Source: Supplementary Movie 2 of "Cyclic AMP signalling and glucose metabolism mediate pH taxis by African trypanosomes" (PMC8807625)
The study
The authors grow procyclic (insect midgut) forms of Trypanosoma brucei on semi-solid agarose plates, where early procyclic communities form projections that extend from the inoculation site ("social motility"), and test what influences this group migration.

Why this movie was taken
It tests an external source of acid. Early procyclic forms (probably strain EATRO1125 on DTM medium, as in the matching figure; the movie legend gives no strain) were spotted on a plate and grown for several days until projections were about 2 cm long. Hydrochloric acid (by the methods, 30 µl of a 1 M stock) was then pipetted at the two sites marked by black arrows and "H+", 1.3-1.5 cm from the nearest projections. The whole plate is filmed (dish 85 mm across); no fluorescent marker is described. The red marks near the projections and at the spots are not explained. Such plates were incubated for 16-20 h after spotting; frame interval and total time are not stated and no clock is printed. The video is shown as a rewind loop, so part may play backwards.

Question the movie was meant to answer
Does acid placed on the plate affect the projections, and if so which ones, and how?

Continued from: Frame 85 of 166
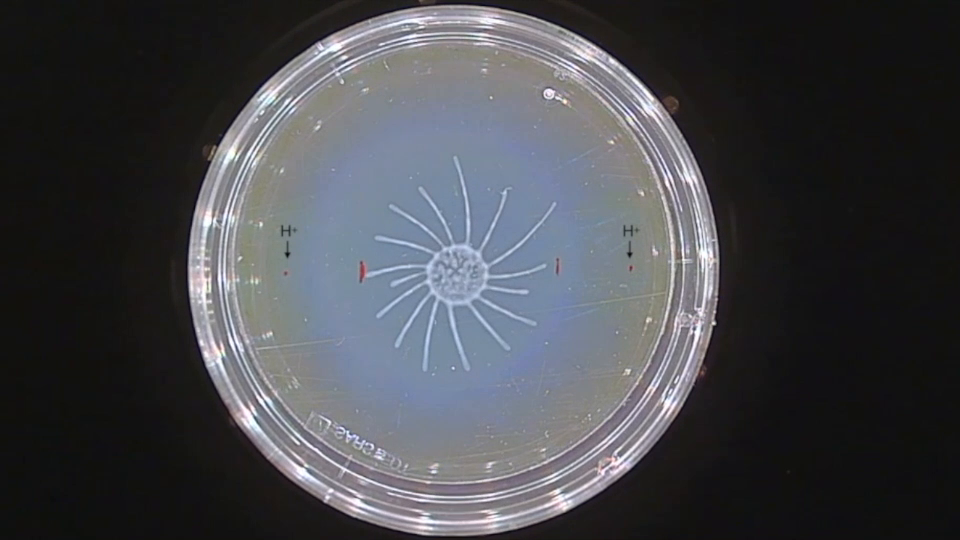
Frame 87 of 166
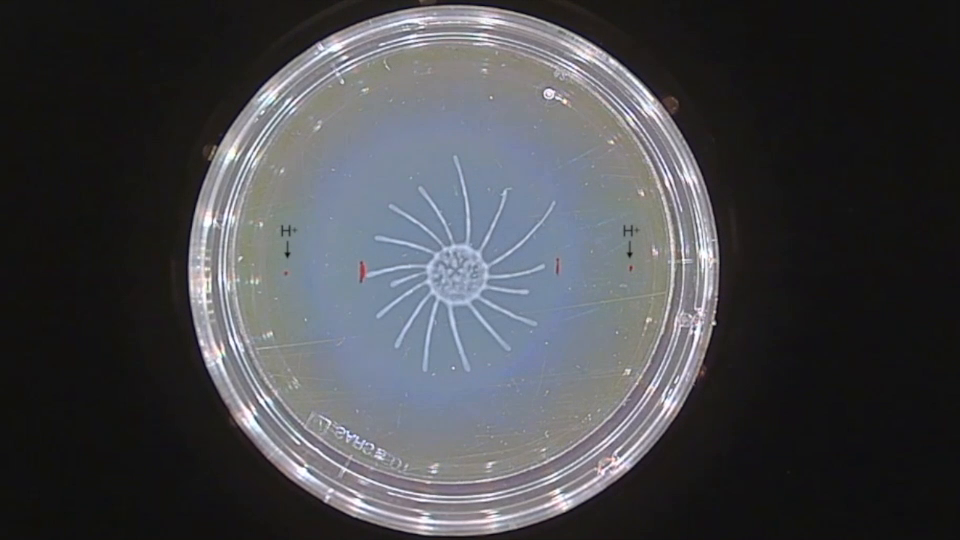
The earliest acid response seems to be starting again in the trypanosome community, at the front of the facing arm beside the long curved one. That tip draws back toward the community by roughly 0.2-0.3 mm over two steps, and the long arm's end may shift by a similar, barely resolvable amount. Arms pointing elsewhere hold their places, so this is not a drift of the plate. The opposite facing tip does not clearly move.

The same small change on the same flank appeared by frame 4, so it supports forward replay and strengthens that hesitant reading of an early retreat without being independent evidence. The withdrawal begins before any hook is visible, so the cells at the outermost edge probably respond first, while the columns behind them remain intact. They may be reversing away from a weak proton gradient, but loss or thinning of a few edge cells would look alike.

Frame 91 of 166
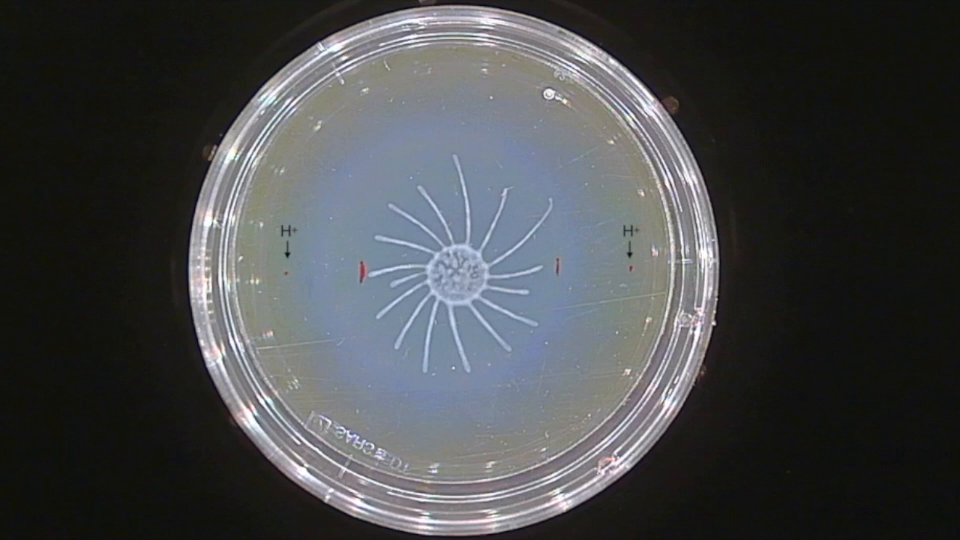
The trypanosomes at the front of the long curved arm are now beginning their turn. The end first narrows, then curls back across its old heading, so the tip lies about 0.6 mm from where it was, on the side away from the acid. The column behind keeps its position, and no dense residue marks the abandoned tip. This fits cells leaving the acid-side edge for a new path better than simple death in place, although dispersal of edge cells could contribute to the narrowing.

The facing tip next to it draws back by another 0.4 mm, slowing toward the end of the interval, and the opposite one, which had barely moved, separates from its mark by about 0.3 mm. The arms next to the facing ones have not yet withdrawn, and some distant arms gain about 0.1-0.2 mm. Turning and withdrawal therefore start close together, nearest fronts first, probably as a shallow gradient arrives, but the long arm's turn is clearer. This replay confirms that front cells are redirected before the hook lengthens; it is not independent evidence for pH sensing.

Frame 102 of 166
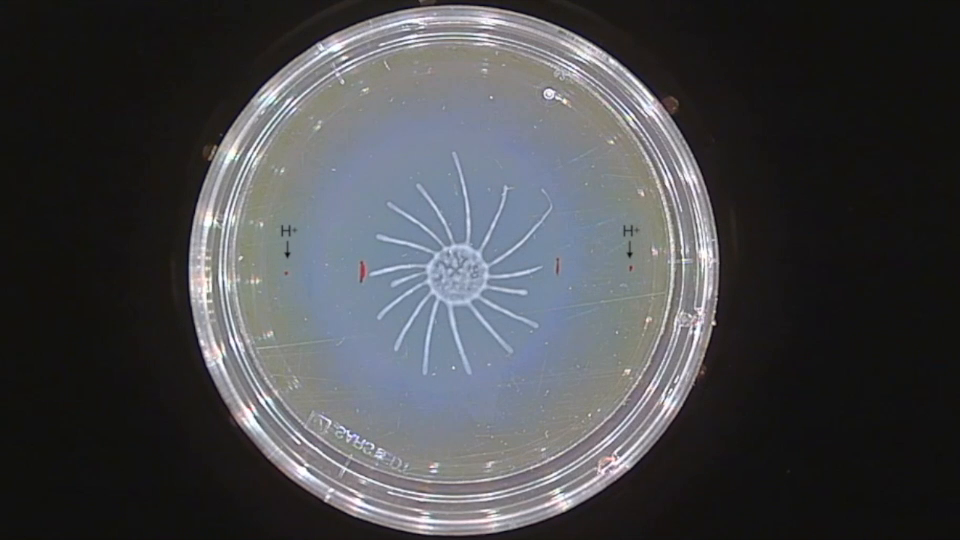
The trypanosomes at the front of the long curved arm are now migrating along their new heading, away from the acid. Their narrow hook has lengthened by roughly 1.8 mm, while the thick column behind it stays in place. Distant fronts gain only about 0.5 mm in the same interval, so the redirected cells advance more than three times as fast as undisturbed arms. They are clearly still motile, which argues against general poisoning at this flank. Such a sparse strand probably advances mainly by swimming of a few leading cells, with little filling-in by division behind them.

The facing tip on this flank has finished its retreat and stays put, tapered, while the opposite one withdraws about 0.2 mm more and then stops. The arms next to them now draw back by 0.2-0.3 mm. Small retreat on both flanks, passing from the facing fronts to their neighbours during outward growth elsewhere, fits a spreading local repellent gradient, although loss of edge cells would look similar. This matches the state at frame 17, so it confirms the order, withdrawal and turning first and hook extension after, but remains the same plate replayed.

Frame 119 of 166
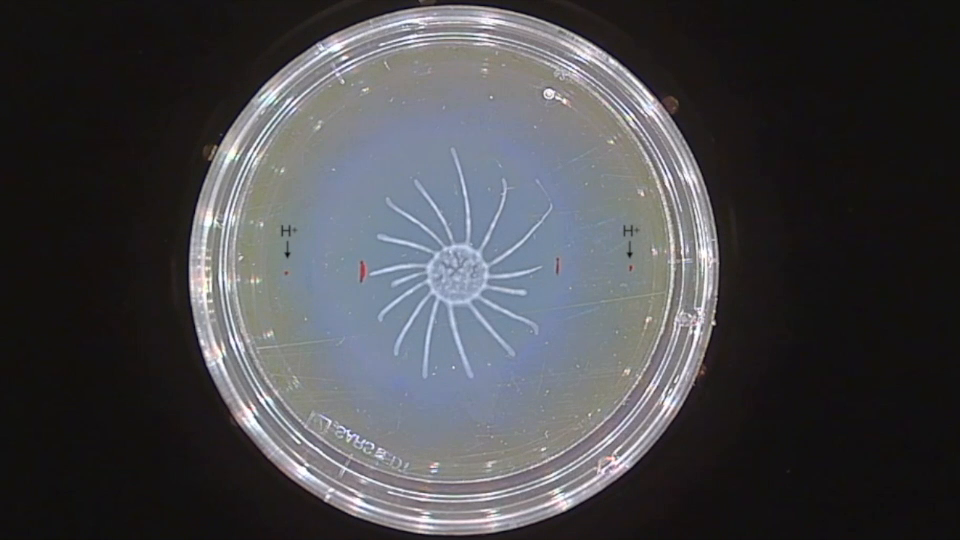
The trypanosomes' avoidance is now spreading from the first front that turned to other columns flanking the acid sites. The arm on the other side of the facing one held its heading earlier, but now curls its tip nearly 1 mm away from the acid, gradually and mainly in the later part of the interval. The next arm beyond the long one also gains about 1 mm and begins to veer from the acid. Smaller curls form on arms on both sides of the opposite facing arm. Meanwhile the long arm's hook lengthens by about 1.7 mm, still sparse, while distant arms gain roughly 0.5-0.6 mm.

On the first flank, the later-turning tip lies slightly further from the acid than the long arm's bend, as a spreading gradient would predict. Of the two opposite curls, one forms well over 2 mm further from its site, but the other is about as close as the long arm's bend and still curls later and less, so distance alone does not set the timing. Uneven acid spread, or differences in approach angle or cell density, could contribute.

Both facing tips hold position without further retreat. This repeats the state at frame 30, and avoidance versus local inhibition there remains open.

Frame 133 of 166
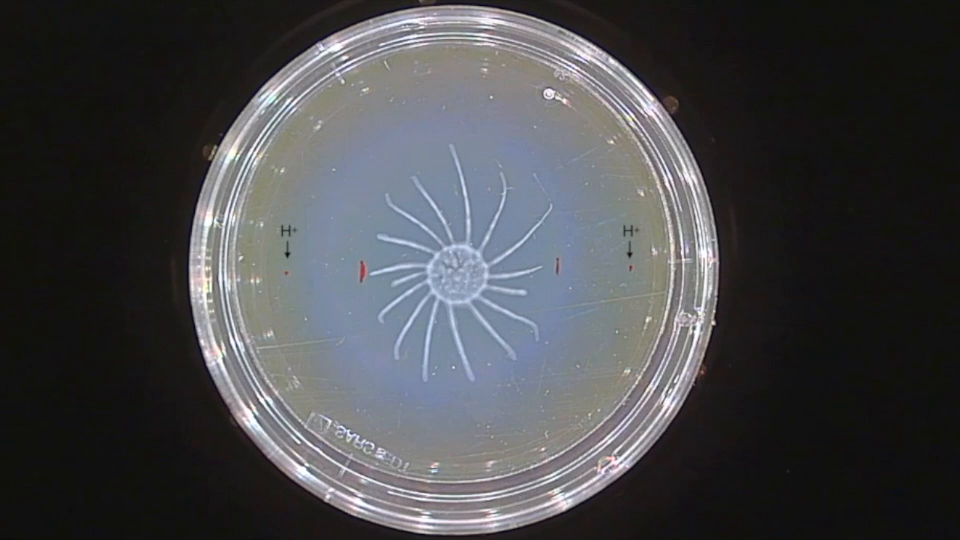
The turned columns on the first flank are migrating faster than the undisturbed arms. The curled arm on the other side of the facing one, the long arm's hook and the next arm beyond it each lengthen by about 1 mm, against roughly 0.5-0.65 mm for distant arms. All extend gradually along their new headings, and the arm beyond the hook now clearly bends away from acid. The hook, which advanced fastest when it first formed, has slowed and stays faint just past the bend, so few cells follow its leaders. The other two have more solid new parts, so faster advance is not limited to a sparse strand. The repellent gradient may make cells swim down it more persistently, although fresh agar or differences between arms could also contribute.

Beside the opposite site, one curl lengthens by about 0.6 mm, like a distant arm, and the other by only 0.3 mm, so the two flanks remain unequal. Both facing tips stay arrested, with intact columns. This repeats the first pass around frames 30-43, so it confirms the sequence without separating avoidance from local inhibition at those fronts.

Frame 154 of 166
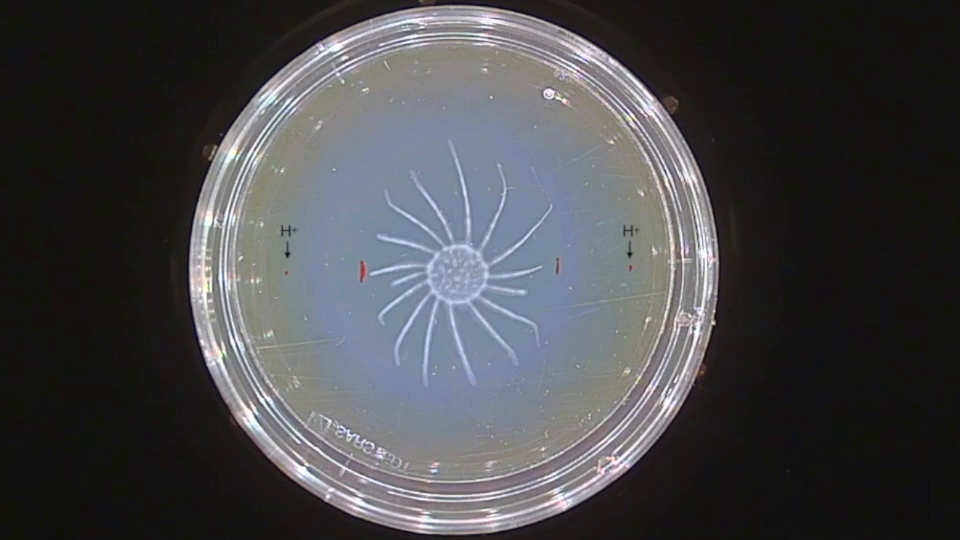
The trypanosome community keeps advancing around the acid, and the turned columns have only partly lost their speed advantage. The long arm's hook and the curled arm across from it each gain about 1 mm and so are slower per frame than before, though still slightly ahead of distant arms, most of which gain roughly 0.7-0.9 mm. The arm beyond the hook gains about 1.4 mm, leaning further from the acid, and stays nearly twice as fast. One possibility is that the first two fronts have moved into a shallower gradient, where their swimming is less biased, but uneven arm growth could also explain the difference.

Both facing tips stay arrested with intact columns, so avoidance and local inhibition there remain unresolved. Beside the opposite site, one curl gains about 0.8 mm, as much as a distant arm, while the other barely advances.

In the central disc, the dark branching gaps close progressively through the interval. The arms, the disc's rim and its bright patches keep their contrast, so cells are probably dividing or swimming into the gaps, far from the acid. This part repeats the first pass, ending as at frame 62.

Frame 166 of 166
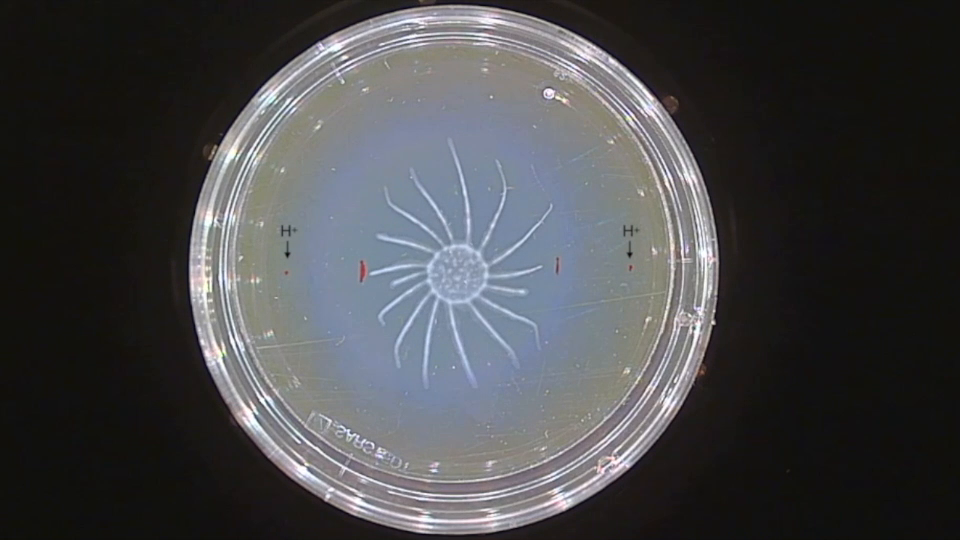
The trypanosome community keeps migrating around the acid, and no new behaviour appears before the movie ends. Most arms pointing elsewhere gain about 0.2-0.3 mm. The arm beyond the long one gains roughly 0.6 mm, leaning from acid, and the curled arm across from the hook about 0.5 mm, so these turned fronts still outpace undisturbed ones. The long arm's hook, now very faint, gains about 0.4 mm, so its leading cells remain sparse and have lost most of their early speed. Both facing tips stay arrested with intact columns, and no bend relaxes.

Over the whole sequence, acid affects arms according to their position: facing arms draw back by 0.6-0.8 mm and then stall, flanking arms turn away, and distant arms grow on by about 3 mm. Opposite bends around each site, made by cells still advancing, fit negative chemotaxis along a diffusing proton gradient, probably sensed at the front. However, pH was not measured, no chloride or plain-liquid control is shown, and local inhibition of the facing tips remains possible.

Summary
Early procyclic trypanosomes migrate as groups: many swimming cells form columns that extend from the inoculation site and remain separate. Hydrochloric acid on opposite flanks changed this migration according to each column's position. No clock is shown, so times are frame numbers.

At frame 1 all the arms are established. One facing tip draws back between frames 2 and 10, the opposite one mainly between frames 6 and 17, each by 0.6-0.8 mm. An arm next to each retreats by 0.3-0.4 mm slightly later, so the response passes from front to front. The end of a long neighbouring arm begins to bend by frames 4-6. By frame 17 it has a sparse hook pointing away from the acid, and by frame 30 other flanking arms turn too, on both flanks. Through frame 71, turned fronts advance, facing tips stay arrested and distant arms keep extending, by about 3 mm in all. The movie then rewinds, reaching the start at about frame 84, and replays the same response to frame 166.

Columns behind the turns stay in place, so cells at the front set the new heading. They probably bias their swimming down a spreading proton gradient.

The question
Yes. Acid affects the nearest projections: facing arms retreat slightly and stall, their immediate neighbours stall too, and flanking arms turn away, bending in opposite senses on the two sides of each site. Distant arms keep advancing. Frames 17, 30, 41 and 62 show this best, with 91-166 replaying it; comparing frames 1 and 166 shows the net effect.

The movie answers which arms respond, and how, clearly for this plate. It answers the mechanism only partly. Continued advance after turning supports repulsion over general poisoning, but the facing arms could be locally inhibited. pH is not measured, and no salt or plain-liquid control is shown. In the study's companion movie with sodium hydroxide, facing arms advance by roughly 5 mm and flanking arms bend toward the spots, so spotting a liquid does not by itself stop or repel arms. The replay is not a replicate.

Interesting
First, the facing arms stall as intact columns and do not split or turn. A head-on gradient may offer cells no favoured side, or acid may immobilise them. Elsewhere, projections meeting another community also either halt or divert (PMC2813273). The arrest is clear, its cause is not. Imaging single cells at these tips with a viability dye, then neutralising the acid, would separate the two.

Second, turned fronts on one flank outpace distant arms. The first hook starts more than three times as fast, then slows almost to their pace and stays sparse; the arm beyond it keeps an advantage of nearly twofold to the end. On the opposite flank there is no such advantage. Cells may swim more persistently down a steep gradient, with few followers. I am fairly sure of the speed difference and unsure of the cause. Tracking labelled cells alongside a pH indicator, with fronts turned by a physical barrier as control, would test it.

Third, gaps in the central disc close between about frames 20 and 62 while arms extend, so cells probably multiply or move there. The disc's rim and bright patches stay distinct, so lost contrast is unlikely. I am sure of the filling, less of its cause. Labelled cells mixed into the disc and a division marker would show which process dominates.

